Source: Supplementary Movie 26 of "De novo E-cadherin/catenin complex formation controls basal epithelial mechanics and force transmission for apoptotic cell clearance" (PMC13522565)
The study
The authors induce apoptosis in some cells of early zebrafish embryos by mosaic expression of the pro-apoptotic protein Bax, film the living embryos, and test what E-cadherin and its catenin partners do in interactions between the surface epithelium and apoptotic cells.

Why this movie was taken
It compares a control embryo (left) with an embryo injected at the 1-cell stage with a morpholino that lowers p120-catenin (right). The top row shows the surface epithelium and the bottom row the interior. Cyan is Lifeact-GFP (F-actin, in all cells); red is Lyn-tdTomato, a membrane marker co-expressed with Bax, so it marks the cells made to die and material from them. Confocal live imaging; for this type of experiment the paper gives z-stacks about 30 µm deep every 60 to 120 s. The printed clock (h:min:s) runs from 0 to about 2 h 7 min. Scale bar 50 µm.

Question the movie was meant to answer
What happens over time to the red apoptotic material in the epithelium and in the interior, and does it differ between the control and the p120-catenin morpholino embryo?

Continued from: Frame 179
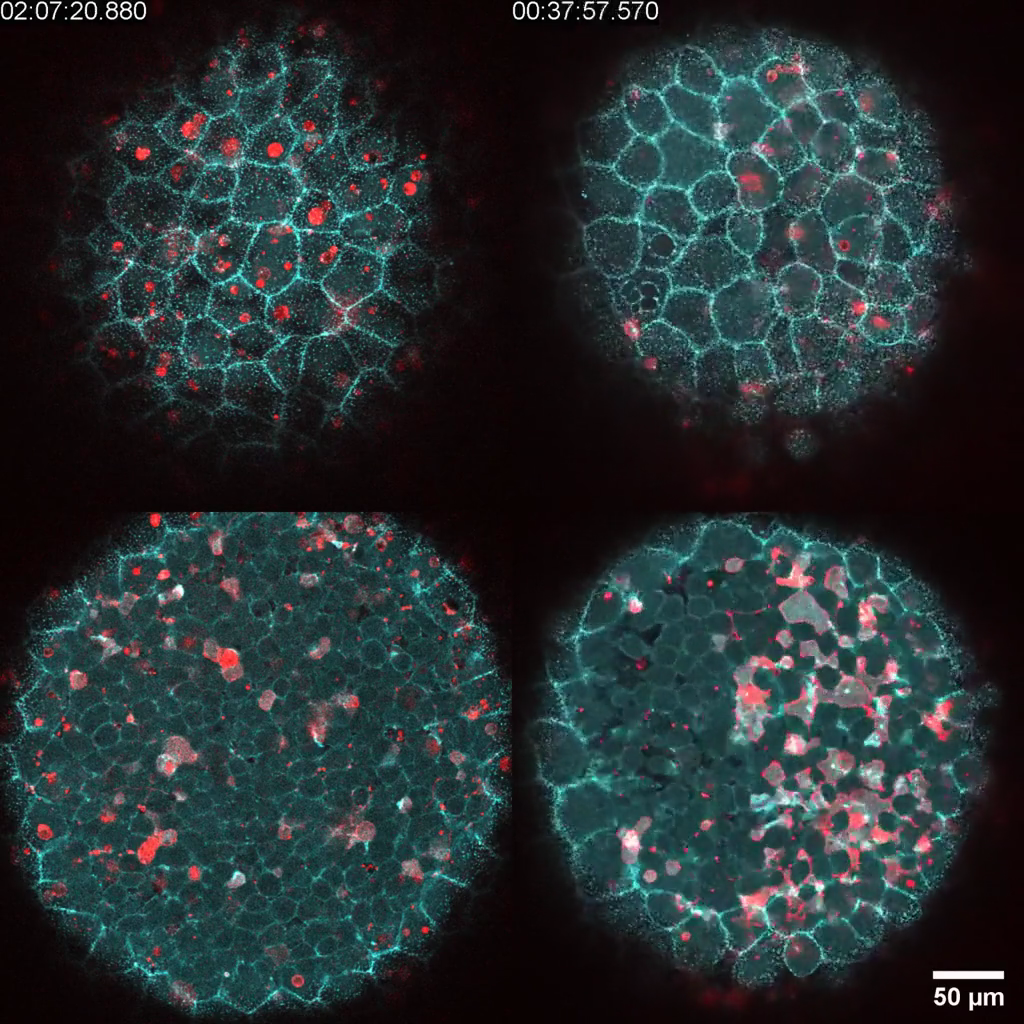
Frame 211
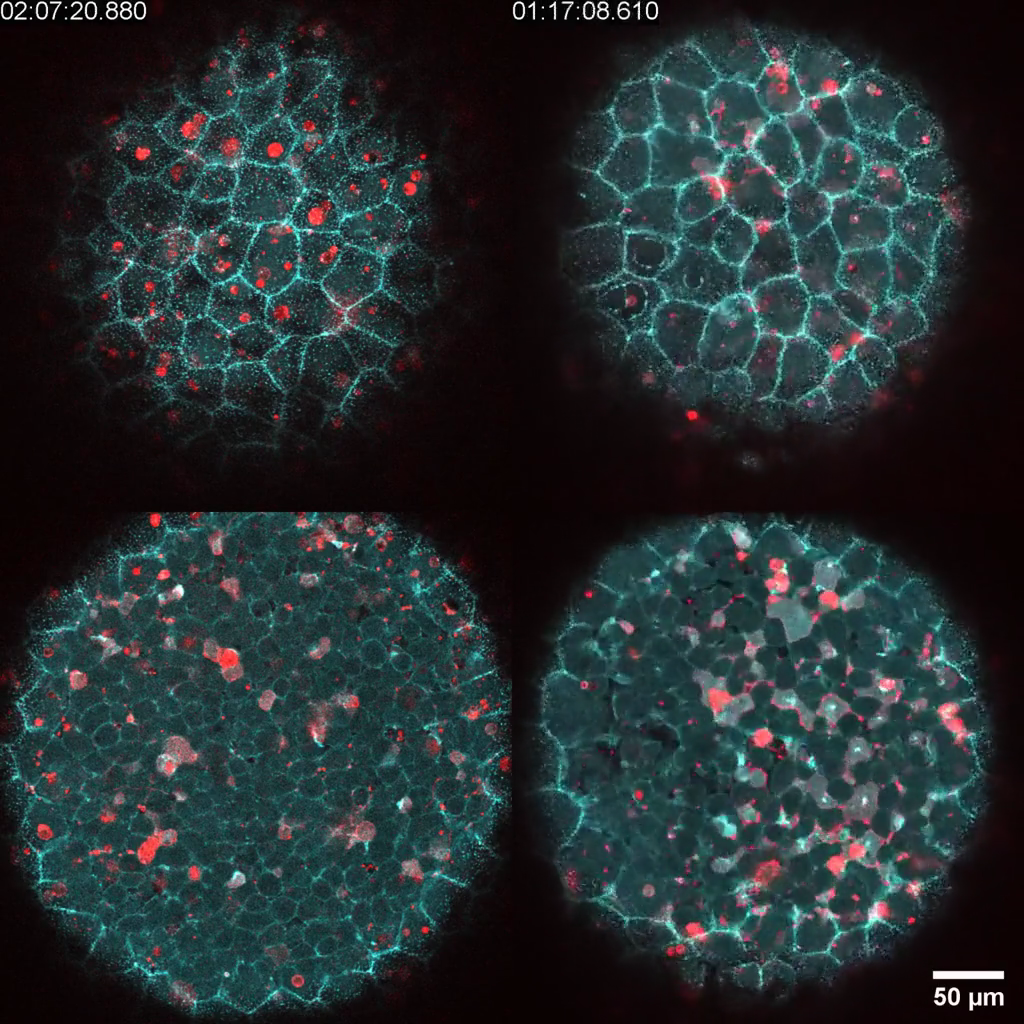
The morphant epithelium can still take in dying material. The F-actin-rich mass that lay against its margin crosses into an epithelial cell's outline at about 44 to 49 minutes; F-actin caps its inner end, the cell border becomes continuous behind it by about 53 minutes, and the mass then travels across the cell to its outer surface and turns granular. Engulfment and transport of the phagosome explain this best, although a single section cannot exclude the mass lying over or under the cell. In the vacuolated cell nearby, a small labelled body arrives with a flash of F-actin at about 59 minutes. The partitions between vacuoles then disappear, leaving the body inside one large compartment, as expected if a phagosome fused with macropinosomes.

These events are few against the load. Over these 39 minutes, labelled material falls from about 28% to 21% of the interior, and the masses thin and pale into concave pieces wedged between unlabelled deep cells, several with a bright central Lifeact spot, perhaps a collapsed actin network. One broad, pale mass barely changes. So far the fraction lost is similar to the control's at this age.

At the surface, many labelled patches are diffuse or lie along cell borders, and compact round bodies number fewer than 20, against about 30 in a smaller section of the control. This is the first hint that p120-catenin supports uptake, though section depth and embryo age could contribute. Epithelial cells become more polygonal with straighter junctions, so the earlier bulging probably did not signal failing adhesion.

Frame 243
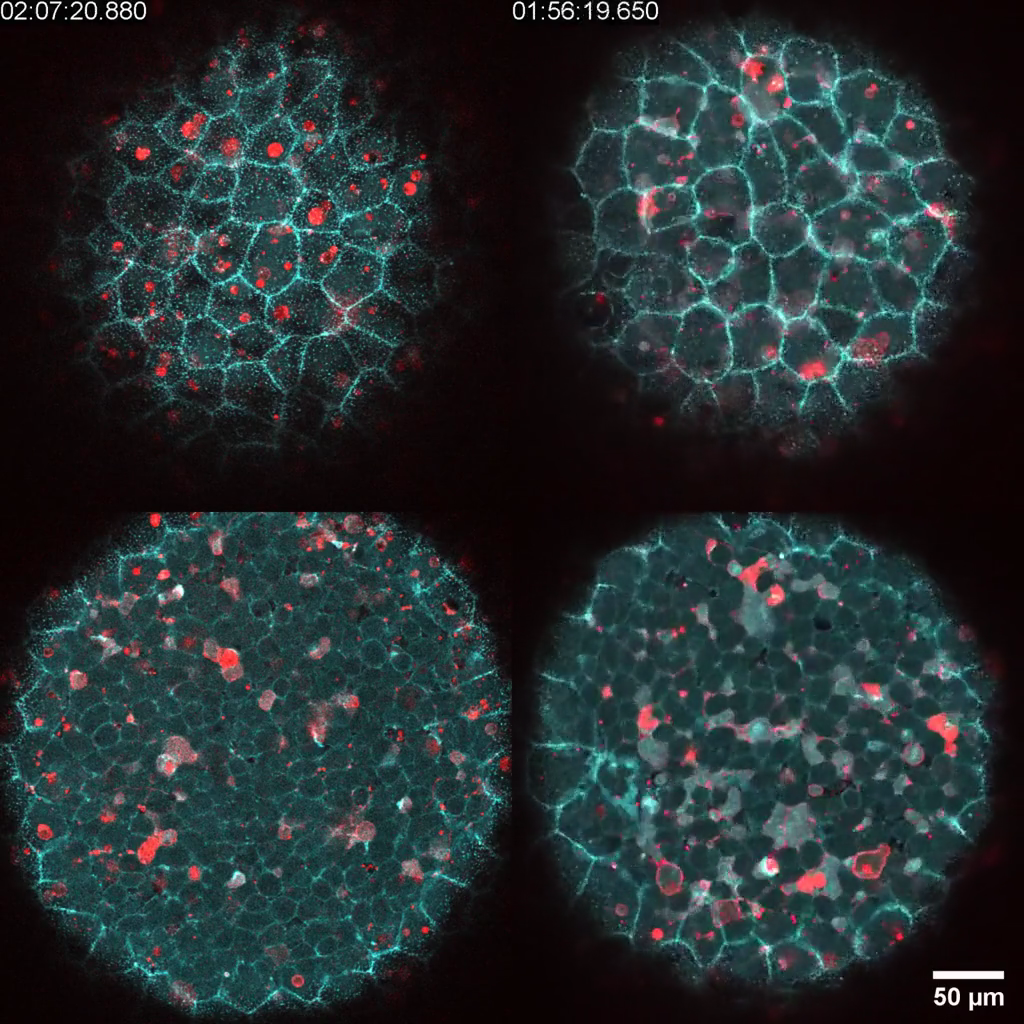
At nearly the control's final time, the morphant's clearance has slowed: labelled material falls only from about 21% to 18% of the interior over these 39 minutes. Pale masses remain wedged between smaller, crowded deep cells, and some have spread toward the half that began almost empty, probably carried by deep-cell movement. Near one epithelial margin, several bodies with strong Lyn-tdTomato rims become large and hollow-looking. One expands over about 15 minutes, perhaps swelling as its membrane fails late in death, or rising into the section.

The epithelium remains continuous and keeps its vacuole-held body, which supports internalised cargo. It gains a few large labelled patches, one grainy and rounded within a cell outline, but most material is faint specks or irregular patches beside borders. It holds about 18 compact bodies, against nearly 40 in the control at this age, so the contrast now supports p120-catenin promoting uptake. Uneven starting load, section depth and the single embryo per condition limit that inference.

In the last few minutes, the largest cargo-free vacuole, about 24 µm across, abruptly shrinks, and F-actin gathers into a ring in the deeper section of the same cell. Basal contraction of that cell is a likely cause, perhaps with its descent out of the sheet.

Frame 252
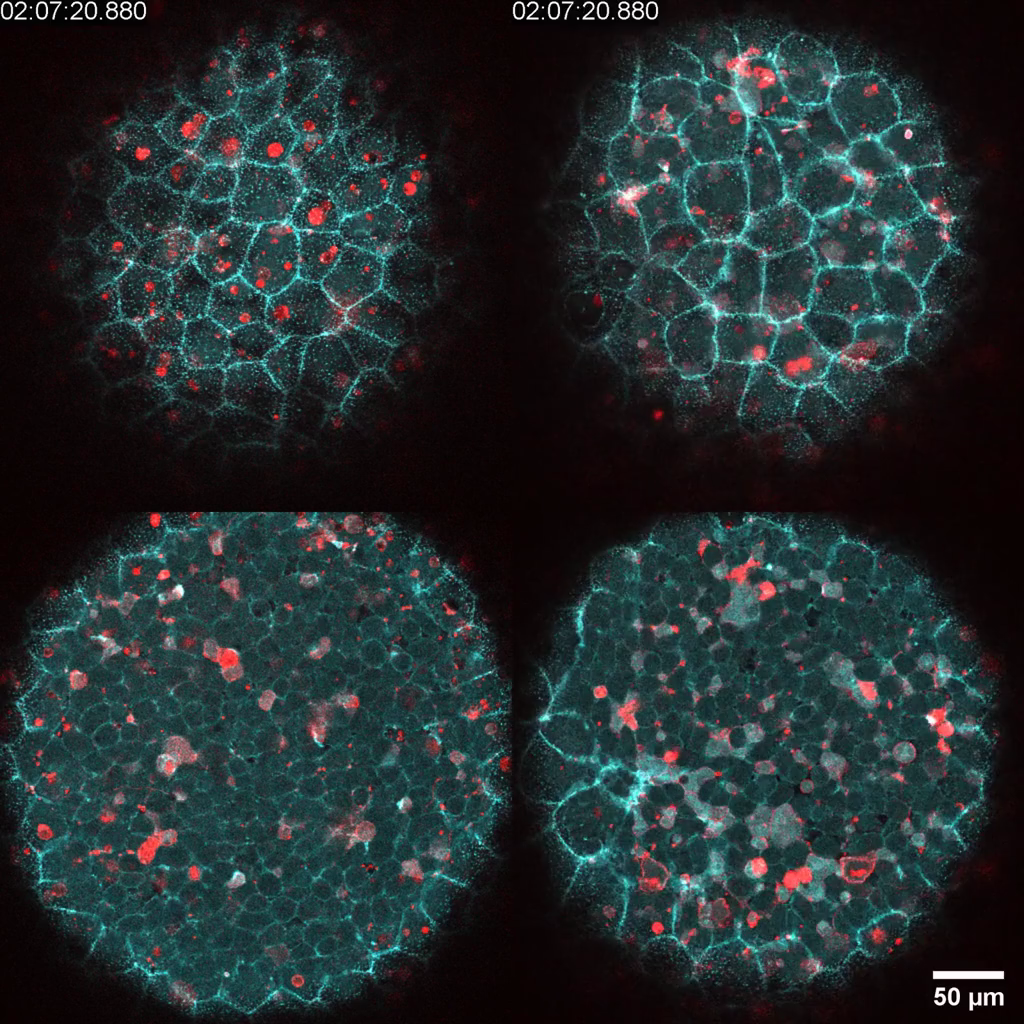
With both embryos at 2 h 7 min, the morphant still holds more dying material in its interior than the control, about 18% of the section against 14%, or a little over half of its starting load against a third. Its epithelium also holds fewer compact, round bodies. Death continues inside: the chain of pale fragments between the central deep cells thins and breaks up, while broad pale masses nearby persist. The hollow-looking bodies near the margin become more angular and gain clumped Lyn-tdTomato inside, so they are not simply swelling until they burst; membranes may be collapsing inward. One compact body loses its bright Lifeact, while a mass at another margin gains an F-actin edge within minutes.

At the surface, F-actin brightens against one labelled patch and around a small round body. These are candidate uptake sites, but no cup is seen closing in these minutes. Beneath the shrinking vacuolated cell, the F-actin ring thickens against the pale masses, consistent with basal actomyosin contraction. The sheet stays continuous, so the weaker accumulation is not explained by its collapse. Together, the embryos support p120-catenin promoting epithelial uptake, with uptake reduced rather than lost; uneven Bax load and single embryos keep this provisional. Extra specks partly reflect the sharper last image.

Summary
The enveloping layer is a cadherin-sealed sheet over deep cells, and with no professional phagocytes yet present, it is a likely sink for apoptotic debris. In the control, Bax cells begin as broad, irregular masses throughout the interior. They contract and fragment beside transient F-actin patches, and smaller, crowded deep cells fill the space. Labelled material covers about 44% of the interior section at first, 39% at 46 min, 30% at 1 h 11 min, 19% at 1 h 50 min and 14% at 2 h 7 min. The epithelium shows few labelled spots at first, about 20 compact bodies by 46 min, about 30 within cell outlines by 1 h 11 min and nearly 40, some larger and persistent, by 1 h 50 min. This fits uptake and slow degradation.

In the p120-catenin morphant, Bax cells also break up and pale, so death proceeds; their membrane label fades faster than the control's. Labelled material falls from about 33% to 21% of the interior by 1 h 17 min, a similar fraction to the control, but then stalls near 18%, spread more widely. Its epithelium stays continuous and takes in some material, but ends with about half as many compact bodies, and more material diffuse or beside borders.

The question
Partly answered. Control label declines in the interior while round bodies accumulate inside epithelial cells. The morphant's epithelium gains fewer such bodies from about 1 h on, and its interior keeps a little over half of its starting load at 2 h 7 min, against a third in the control; this interior difference arises only in the second hour. Both support p120-catenin promoting epithelial uptake. Uptake is reduced rather than abolished: one F-actin-rich dying mass crosses into a morphant epithelial cell at about 44 to 53 min and moves to its outer surface, and a smaller body enters a vacuolated cell at about 59 min. No fragment is followed from interior to epithelium in the control. The control's surface section shifts in depth early, starting loads differ in amount and distribution, and there is one embryo per condition.

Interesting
Many morphant masses lose Lyn-tdTomato but keep diffuse Lifeact, while compact bodies stay bright. Strong label is halved by about 21 min, when total labelled area has hardly changed. Dying cells may shed or internalise membrane before their cytoplasm disperses, or some pale masses may be living cells that expressed little Bax. The fading is clear, its cause uncertain. A caspase reporter and a membrane-permeability dye, with a second membrane label, would help.

F-actin-edged vacuoles in neighbouring morphant epithelial cells grow, one from about 12 to 24 µm. In another cell several merge, by about 1 h 12 min, into one compartment that holds a labelled body to the end. This looks like macropinosomes fusing with a phagosome. The growth and merging are clear, the identity is a guess; fluid-phase dextran and a PI(3)P reporter, in control and morphant embryos, would test it.

From about 1 h 53 min, the largest cargo-free vacuole shrinks as an F-actin ring forms in the deeper section of the same cell, beside pale masses and away from the heaviest initial load. Another movie of this study shows Myosin II locally enriched at the basal plane of p120-catenin-deficient epithelium amid apoptotic material, so basal actomyosin contraction, perhaps with descent of the cell from the sheet, is plausible; an oblique section is the alternative. Three-dimensional imaging, myosin reporters, laser cuts and p120-catenin rescue would test it.

